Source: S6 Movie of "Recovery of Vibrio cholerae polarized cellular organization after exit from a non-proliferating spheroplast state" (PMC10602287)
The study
V. cholerae is normally a curved rod. In L-arabinose it turns into viable, non-proliferating, cell-wall-deficient spheres (spheroplasts). The authors remove the L-arabinose and use live video-microscopy to follow cell shape, the cell-wall synthesis and division machineries, and chromosome organization.

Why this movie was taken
It is one of several examples in the basic description of what single spheroplasts do after L-arabinose removal, with no inhibitor added. The cells are derivatives of strain N16961; the exact strain is not given for this movie. They were washed free of L-arabinose and kept at 30°C in M9 minimal medium, as a rule on an agarose pad. Single grey panel with no fluorescent marker described: by the general methods, each image is a bright-field picture reconstructed by software from a stack of 32 focal positions, 1.6 µm below to 1.6 µm above focus. One frame every 5 min; 150 frames, so roughly 12 h if none were dropped. No clock or scale bar is visible in the frames checked.

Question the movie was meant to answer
How do the shape, size and number of cells change over time, starting from a spheroplast, once L-arabinose is removed?

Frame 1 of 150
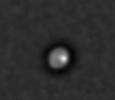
A single *Vibrio cholerae* cell sits here as a spheroplast, deficient in the peptidoglycan wall that normally holds this species as a curved rod. In a walled cell, turgor pushes the membrane against a crosslinked peptidoglycan mesh between the inner and outer membranes. In rod-shaped bacteria generally, MreB-guided synthases insert new mesh along the sides, while FtsZ gathers the division machinery at mid-cell to build the septum. In *V. cholerae*, the periplasmic protein CrvA adds the curve [PMC7695739]. Without a sound wall, tension in the remaining envelope favours a sphere, which fits the nearly round, slightly ovoid outline with no poles, curvature or constriction.

The cell appears intact, with a continuous boundary and a body that contrasts evenly with the medium, so it has not lysed. One compact spot beside the envelope refracts more strongly than the rest. It could be condensed cytoplasm or a dense inclusion, or partly a lens effect of the curved cell; without a marker I cannot choose.

L-arabinose has just been removed. The test is whether a cell with no rod template can rebuild its wall, grow, re-establish an axis and divide. One frame cannot show whether that repair has begun.

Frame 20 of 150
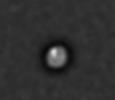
The spheroplast is still in a lag about 95 minutes into the recording: it stays intact and single, with no clear gain in size, no lasting elongation and no constriction. Growing walled *V. cholerae* would be expected to enlarge noticeably in that time, so this cell has probably not resumed net growth. It could still be clearing residual effects of L-arabinose, restoring metabolism or laying down peptidoglycan evenly, because new mesh inserted without a rod axis would leave the shape round; none of this is visible without a marker.

The cell's interior is not static. The refractile region passes from one side through the middle, at times stretched toward the envelope, and ends near the opposite side. This weakens a simple lens effect of a fixed, rounded cell, and favours a real asymmetry in the contents. Either that material moves through the cytoplasm or the whole spheroplast rolls, carrying it along; the nearly round outline cannot separate the two.

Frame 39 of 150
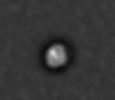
The spheroplast is still in its lag a little over three hours into the recording: one intact cell, no constriction, and a projected area only about 6% larger than at the previous note. Its outline, however, no longer relaxes to a smooth curve. Over about the last 50 minutes the refractile body has become slightly angular, with a flattened flank and a blunt shoulder that keep roughly the same orientation. Beside that flank the dark rim becomes wider, so the outer boundary is probably still round while the cell body behind it flattens.

A likely cause is an enlarged periplasm. In *V. cholerae* spheres made by wall inhibitors, the periplasm condenses into one compartment that pushes the cytoplasm aside while the outer membrane stays mostly circular [PMC4401780], and in this study's cells with a periplasmic marker such a pool lies against the flat flank. There is no marker here, so this remains an inference; patches of new peptidoglycan or uneven contact with agarose could add to it. This is not yet a rod axis.

The refractile material leaves the envelope for the cell centre, swings briefly toward the blunt shoulder, and returns toward its original flank. Because the shoulder does not turn with it, movement within the cytoplasm now looks somewhat likelier than whole-cell rolling. The material's identity is still unknown.

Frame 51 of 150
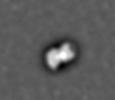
The spheroplast has left its lag and is breaking its round symmetry, going from one slightly angular body to two broad lobes joined by a waist within an hour. One side indents first as the neighbouring corner pushes outward. The opposite side follows only in the last 20 minutes or so, and the cell is now longer along the axis through both lobes. Projected area rises only about 10%, so this is mostly reshaping.

The flattened flank has become a concave end between two protruding corners. A faint layer with a rounded outer edge spans that hollow for much of the hour and is thinner at the end. It is probably enlarged periplasm under an outer membrane that stays rounded: in this study's cells with a periplasmic marker, the marker fills just such a hollow. The concavity therefore looks like cytoplasm growing around a periplasmic pocket, though locally stiffened wall may also help hold the corners.

The paired notches of the waist need a separate explanation: a neck left between bulging regions, or an early FtsZ constriction. In one sister cell with tagged FtsZ, a similar hollow formed while FtsZ was still diffuse, so the hollow at least need not be FtsZ-driven. The lobes remain connected, so this is not yet division. The refractile material ends near the waist, mainly on the side of the two-cornered lobe.

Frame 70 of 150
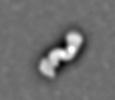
The recovering cell is now growing fast, not just reshaping: over about 95 minutes its end-to-end length nearly doubles and its projected area rises by about 85%, far more than in the previous four hours. In the first 15 minutes the hollow between the two corners fills out and the pale layer over it thins to nothing distinct, so the probable periplasmic pocket has shrunk or moved out of view. Most new length then appears between the original lobes, where the waist stretches into a narrower tube while the smaller lobe barely enlarges. Later the larger lobe also narrows, leaving a broad cap at its far end.

This pattern suggests that wall synthesis is again making cylinder, probably under MreB guidance: a spheroplast given the MreB inhibitor A22 in the same study makes no tube. In *Bacillus subtilis*, too, round cells regain rods from local bulges in which MreB motion becomes oriented [PMC5854468].

The earlier waist as a whole was therefore not simply a closing division site. A cleft does sharpen where the tube meets the smaller lobe, possibly an FtsZ-driven septum, but the two still touch and separation is unproven. In the last 30 minutes the tube bends into an S. CrvA-biased growth, uneven wall insertion or buckling against agarose could each cause this. Two refractile spots now flank the bend; without a DNA marker they cannot be called segregating chromosomes.

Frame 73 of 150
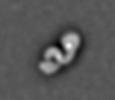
The recovering cell gives way mechanically at the joint between the tube and the smaller lobe. For about ten minutes its shape barely alters. Then, within a single 5-min step, the lobe swings round, the tube's near end hooks tighter, and a gap opens between the tube's inner curve and the lobe, whose other end now lies close to the tube's next bend. Wall growth is too slow for such a jump, so elastic stress stored in the bent envelope was probably released, with friction or adhesion to agarose perhaps having held it back.

A pivot at the earlier cleft means the joint is flexible there. That fits a septum whose peptidoglycan is being split by amidases, but equally a thin, poorly walled neck. The two parts still touch, so division remains unproven.

The stronger refractile spot shifts from the neck toward the larger lobe, which rounds slightly. The second spot stays distinct in the tube's middle limb once the darker frame is allowed for, so the two move apart a little, but nothing here identifies either of them.

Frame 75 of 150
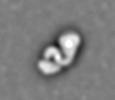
The cell holds its new S-shaped posture after the sudden pivot, so the release looks like a one-off jump to a mechanically stable state. Over these 10 minutes the tube keeps its bends, the gap beside the smaller lobe stays open, and the two parts still touch, with no sign of separation.

The larger lobe does change. Its rounded end spreads into a broad, flattened cap with two blunt corners, tapering into the tube as a wedge. That reverses the slight rounding I noted before, which was therefore transient. Turgor on an evenly yielding wall would round the end. The cap may carry stiffer or unevenly built peptidoglycan, or periplasm may again be collecting at this end, which carried the two-cornered hollow earlier; a small roll of the lobe could show a similar outline. Ten minutes is too short to demonstrate growth, especially as the final frame is brighter overall, which also exaggerates the main refractile spot. Both refractile spots keep their places, and their identity remains open.

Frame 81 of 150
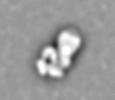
The recovering cell is now partitioning itself, with two constrictions progressing over 30 minutes. At the tube's second bend, the link between the larger lobe and the arched middle segment thins and fades while the lobe's stalk straightens and ends in a blunt tip, like a new pole. Meanwhile the smaller lobe is notched on its outer edge, and the notch deepens into a seam between two short bodies. This steady narrowing differs from the earlier snap and favours septation, probably FtsZ-driven with inward peptidoglycan synthesis, although tearing of a weak neck remains possible at the bend. Touching parts, and a brighter final frame, leave full separation unproven.

The smaller lobe is therefore not merely the inert end I suggested earlier; it can constrict. The larger lobe stays an angular wedge, and its flat cap turns oblique and slightly hollow. A pale layer with a rounded outer edge now spans that hollow, as at the concave end hours before, so a periplasmic pocket has probably formed or reopened there and the cap's odd shape need not reflect stiff old wall alone. The main refractile spot shifts toward the stalk; the second remains across the thinning bend, its identity still unknown.

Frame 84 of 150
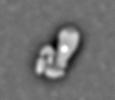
The recovering cell is coming apart into separately moving bodies, so the constrictions now look like probable divisions. Most of the motion falls in one 5-min step. The two short bodies of the smaller lobe swing in opposite senses about their seam, and the arched segment's inner limb withdraws to a free, blunt tip. Over the next 10 minutes the gaps are held or widen slightly. A joint that narrows gradually and then gives way abruptly fits amidases cutting the last shared septal peptidoglycan, releasing stored bending stress; tearing of a weak neck remains possible. Neither outer-membrane scission nor cytoplasmic separation can be resolved, and the outer short body still abuts the arch.

The freed inner body is a shallow crescent, as CrvA would promote, though inherited bending could also explain it. The larger lobe becomes slightly longer, its cap narrower and its stalk thicker, while the pale layer over the cap thins to a small dome between two blunt corners. Cytoplasm is probably growing into the periplasmic pocket as the wedge is remodelled toward a rod, unless the lobe has rolled. It keeps the main refractile spot, whose sharper look reflects the darker final frame.

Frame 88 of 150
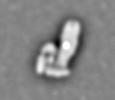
The bodies are growing as rods, with no clear new separation in these 20 minutes. The freed lower body lengthens by roughly a quarter without widening, as expected when new peptidoglycan goes into the side wall, probably under MreB guidance. Such growth suggests a working wall machinery and a body that survived the probable division. Its crescent also flattens; this weakens my CrvA reading and favours inherited bending that growth is relaxing, though CrvA could simply be scarce.

The larger body lengthens by nearly a fifth, while its cap narrows mainly in the last 10 minutes. Its projected area rises only modestly, so it is mostly remodelling from wedge toward rod. A small roll could contribute to the late narrowing, but not easily to the steady lengthening. Two blunt corners persist at its far end with a small dent between them and no broad pale layer left over it. They may be the sides of a closing periplasmic pocket, or old polar wall that is replaced slowly. The refractile spot stays near mid-length, its identity unknown.

The arch's inner limb becomes more bead-like, perhaps an early constriction, but it is too small to be sure.

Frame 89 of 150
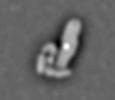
The larger body's old cap now looks more like an ordinary rod pole. Over this one 5-min step its shoulder on the arch's side draws in, the two blunt corners merge into a single rounded end that leans slightly to one side, and the body gains a little length. A reading of those corners as old polar wall being replaced slowly now looks doubtful, because this change is too quick for wall turnover alone. Cytoplasm filling the last of a periplasmic pocket would round the end this quickly; turgor acting on a wall that has become more even, or a slight roll showing a narrower face, could do so too. A darker frame could also trim the outline a little.

The other bodies keep their arrangement, with no new separation. The bead on the arch's inner limb persists, so an early constriction stays possible but no better supported. The refractile spot holds its place while the cap reshapes, and its smaller look reflects the dimmer frame.

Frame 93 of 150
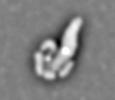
The freed lower body, already the product of one probable division, now divides off-centre, so it has a working division apparatus as well as growth. Its faint kink gives way in one 5-min step. The longer product then swings alongside the larger body over the next 10 minutes, and the gap opens clearly. Gradual growth followed by abrupt hinging again fits amidases splitting a septum, probably FtsZ-built. The shorter product is only about two-thirds as long as its sister, so septum placement may still be imprecise; I cannot tell whether both carry a full genome.

The larger body bends near its refractile spot in that same step, its stalk shifting as the neighbour releases, which suggests stress shared through contact. It also lengthens slightly, while its old cap tapers steadily to a narrow tip, so calling it an ordinary rod pole was premature; progressive remodelling or continued rolling could explain this.

The outer short body lengthens. The arch's bead is more distinct, strengthening the case for constriction, though the final brighter frame adds contrast.

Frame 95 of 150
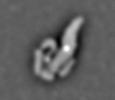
The cells are in a growth phase between divisions, with no new separation in these 10 minutes. The larger body lengthens by several percent, its blunt stalk pushing further among its neighbours and looking somewhat thicker, while its far tip tapers and leans further outward. Continued side-wall synthesis would extend the body, but the slimmer tip could still be partly a roll, or the darker final frame trimming the outline.

Growth now rearranges the cluster. As the stalk advances in the second 5-min step, the shorter daughter of the last division tilts away from it, probably shoved by contact or still released from its old joint. The outer short body also gains a little length, so the small descendants remain active.

The bead on the arch's inner limb dims more than the arch and becomes less sharply outlined. Its earlier distinctness was therefore weak evidence for constriction; a tilted limb or slight defocus fits equally well. The larger body's refractile spot shifts slightly toward the far tip but does not divide, and it probably looks smaller only because the frame is dimmer.

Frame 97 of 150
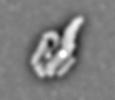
The growing cells have repacked abruptly, mostly within one 5-min step. As the larger body's blunt stalk pushes further between its neighbours, the shorter daughter of the last division pivots to lie beside it, the outer short body tilts inward and the arch is displaced outward by about a cell width. The next step only settles this. Such a jump probably releases elastic stress built up by elongation against neighbours and agarose. The outer body's tip now meets the foot of the arch, so the two look like one long bent limb. A clear gap lay between them just before the jump, so this is most simply end-to-end contact between separate cells.

The larger body kinks more sharply, with a shoulder on its outer flank at the bend. That could be an early division site or just bending; no gap is visible. Its refractile spot moves back toward the stalk, reversing the earlier drift, and looks bigger partly because the frame is brighter. The arch's bead shifts less than the arch itself, so it may be a partly independent fragment rather than a constriction.

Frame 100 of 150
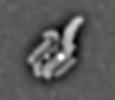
The outer short body comes away from the arch, undoing the contact made in the last repacking. A slight corner is present after 5 min. In the next step the body swings free as a straight rod, its upper end slipping beneath the arch's curved crown. The crown keeps about the size it had before they touched, and the rod about the length of the outer body, so this is two separate cells slipping past each other rather than a division of the arch. Growth of the rod against its neighbours probably drives it. In the last step the rod's lower end juts past the shorter daughter of the earlier division, and a small bead is set off at that end, which could be an early constriction close to the pole.

The crown's inner limb fades more than its neighbours, leaving a faint loop. It may have tilted out of focus or lost its contents; lysis is unproven. The bead inside the arch stays isolated, which supports a separate fragment.

The larger body's stalk pushes on, and the shoulder at its kink sharpens, but the darker frames exaggerate edges and no gap opens. Its refractile spot shifts slightly with the stalk.

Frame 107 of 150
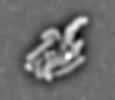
The larger body divides at its kink, so the outer shoulder I had left open as mere bending was probably a division site. Over the first 15 minutes the shoulder deepens into a step, with the far rod and the stalk's side sliding out of line. In the last 10 a dark gap opens and the stub beyond the refractile spot splays outward as a tapered tip. Gradual offset then parting fits amidases splitting an FtsZ-built septum under bending stress; a faint strand beside the gap leaves full separation unproven. The refractile spot stays where the stub meets the stalk and none of it goes with the far rod, so this material is not shared between these daughters.

The straight rod sheds a small rounded body from its lower end, resembling a minicell from division near a pole, though an upright short cell would look similar. The lower slender rod lengthens by about a quarter without widening, as side-wall growth predicts.

The isolated bead elongates and becomes an angular patch against the stalk. It may be a tilted cell settling flat, so calling it a fragment was premature.

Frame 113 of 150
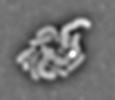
The descendants are now dividing like ordinary growing rods, with two clear separations in 30 minutes. The lower slender rod kinks within 5-10 minutes, then parts into a longer and a shorter product; the straight rod beneath the crown notches later and breaks near mid-length in the last 5-min step, its halves sliding out of line. Both were already slender, so probable FtsZ-driven septation followed by amidase splitting fits better than tearing of a weak neck.

The far rod lengthens and narrows without dividing, bending into a hook, as expected if side-wall synthesis is restoring rod width. The stalk's lower end curls into a J, perhaps through crowding, CrvA or both; whether it has separated from the band above is unclear.

The refractile spot remains at the base of the splayed stub, where it meets the band, so which of the two carries it is still open. The small rounded body keeps the same diameter while its neighbours lengthen, which supports a minicell without proving it.

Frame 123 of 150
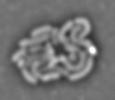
The descendants are multiplying as rods, and the far rod, the remodelled old cap, now divides too. A notch appears at its bend within about 15 minutes and becomes a break in the next 5 to 10, while the outer product swings inward and continues as a hook. So even this late-recovering wall probably supports FtsZ-driven septation.

The middle band kinks steeply about 30 minutes in and, within the next 15 to 20, becomes two angled limbs, probably another division. The kink brightens for about 10 minutes as it forms, perhaps as a cell end briefly tips upright. The crown and the lower J also seem to part at their corners, but crowding leaves both uncertain.

The lower slender rod lengthens by roughly a third without widening and curves around the cluster. Side-wall synthesis explains the length; crowding or CrvA could explain the curve.

The refractile material pulls clear of the band and travels at the splayed stub's end, so the stub carries it. It looks like an inherited polar deposit rather than dividing DNA. The small rounded body still does not grow, as expected of a minicell.

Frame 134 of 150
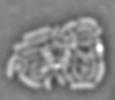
The descendants keep growing and dividing as slender rods, so the recovered wall and division machinery now seem to work repeatedly. Within 10 to 15 minutes the long curved rod at the rim breaks near its middle. Its halves swing almost to a right angle and lengthen, the lower by about a third in the following 30 minutes, without widening. The neighbouring straight rod kinks as quickly, then folds into two limbs over about 25 minutes, probably another septation, though its apex is buried.

The stub with the refractile material parts from its band about 45 minutes in and turns in line with the rim. Envelope now seems to extend both sides of the deposit, so my strictly polar placement is less secure; it still passes undivided to one product.

Rim cells are pushed outward while the central gap fills. The bright vertex there persists from about 20 minutes on, so my brief tipping was too limited: overlap or lasting upright cells fit better, as compression produces in *V. cholerae* biofilms. The small rounded body still shows no growth.

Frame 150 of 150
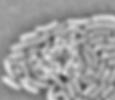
The original spheroplast has become a dense microcolony of rods, with rim cells still growing and dividing over these last 80 minutes. The left-flank rod lengthens by about half in 40 minutes without widening, then breaks within the next 15 as its lower half swings outward. The neighbouring curved rod divides in the same window, and a rod on the upper rim does so earlier. Such repeated elongation and splitting suggest stable recovery of wall synthesis and septation.

Divided rim cells end up overlapping like shingles, probably pushed outward by growth inside. The centre becomes a mottled patch, consistent with tilted or stacked cells under compression, though poorer focus may contribute.

The refractile deposit sits at one end of its cell again, favouring my polar reading, and leaves the field undivided. The small rounded body can be followed for about 45 minutes more, no larger than before, until crowding obscures it; a cell that stays so small while its neighbours divide fits a minicell, though an upright cell seen end-on is not excluded. Parallel rods come into view at the lower right, possibly from a neighbouring microcolony, so a final count could not be assigned to one founder.

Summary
A wall-deficient *V. cholerae* spheroplast rebuilds rod shape by growing a narrow tube out of its rounded body, then divides repeatedly. For about 3 h it stays single, nearly round and little larger. A flattened flank around 3 h 10 min becomes a hollow end between two corners, spanned by a faint rounded layer that is probably an enlarged periplasm. By 4 h 10 min the cell has two lobes joined by a waist, and by 5 h 45 min the waist has lengthened into a bent tube. At 6 h the joint with the smaller lobe snaps open without proven separation. Constrictions deepen by 6 h 40 min, and bodies probably separate by 6 h 55 min. Slender descendants lengthen without widening and divide again from about 7 h 30 min. The larger body remodels more slowly and splits near 8 h 50 min. By 12 h 25 min a crowded microcolony fills most of the field. This pattern fits restored side-wall synthesis, probably MreB-guided (a spheroplast given the MreB inhibitor A22 in the same study makes no rod), and FtsZ-driven septation, but no marker shows either machinery here.

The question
The movie answers this partly: shape clearly, size and number less so. The sequence is sphere (frame 1), angular (39), bilobed (51), tube with lobes (70-73), mixed rods and wide bodies (84-100), then slender rods (113-150). Projected area rises only about 15% by frame 39 and a quarter by frame 51, then by about 85% between frames 51 and 70, when length nearly doubles. Because a sphere is deep, projected area probably overstates the early gain in volume. Individual descendants end much smaller and narrower than the founder. Number stays at one through frame 75, becomes several by about frame 84, and increases to many. Unresolved separations, overlap, cells leaving the field and possible neighbours prevent a final count. One founder gives no recovery frequency.

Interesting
1. Rod width returns unevenly, and the slow end is the one with the probable periplasmic pocket. The tube and smaller lobe yield slender rods while the larger body is still nearly twice as wide at frame 89; its end shows the hollow and pale layer around frames 40-50 and again around 77-84. In antibiotic-induced spheres the periplasm also condenses into one compartment and pushes the cytoplasm aside [PMC4401780]. The layer is visible; calling it periplasm rests on sister movies with a periplasmic marker, and rolling could change apparent width. Periplasmic mCherry with pulse-labelled fluorescent D-amino acids and tagged MreB would test whether the pocket delays wall remodelling.

2. Slow growth and constriction end in jumps within 5 min (steps ending at frames 73, 82, 91, 96 and 99). Bent walls and crowded cells may store elastic stress, released by septum splitting, weak necks or slippage; the last two are repacking and slippage of already separate cells. The jumps are certain; the causes are not. Imaging every few seconds with membrane and FtsZ markers, on agarose of different stiffness and in amidase mutants, could separate them.

3. One refractile deposit persists undivided, passing to one descendant at each separation. It could be aggregated protein, polyphosphate or another inclusion inherited from the spheroplast. In a sister movie with a periplasmic marker, a similar spot lies outside the periplasmic pool. Persistence is well supported, identity unknown. DNA, lipid and polyphosphate stains with a tagged aggregate-binding chaperone would identify it; comparing sister growth would test for a cost.

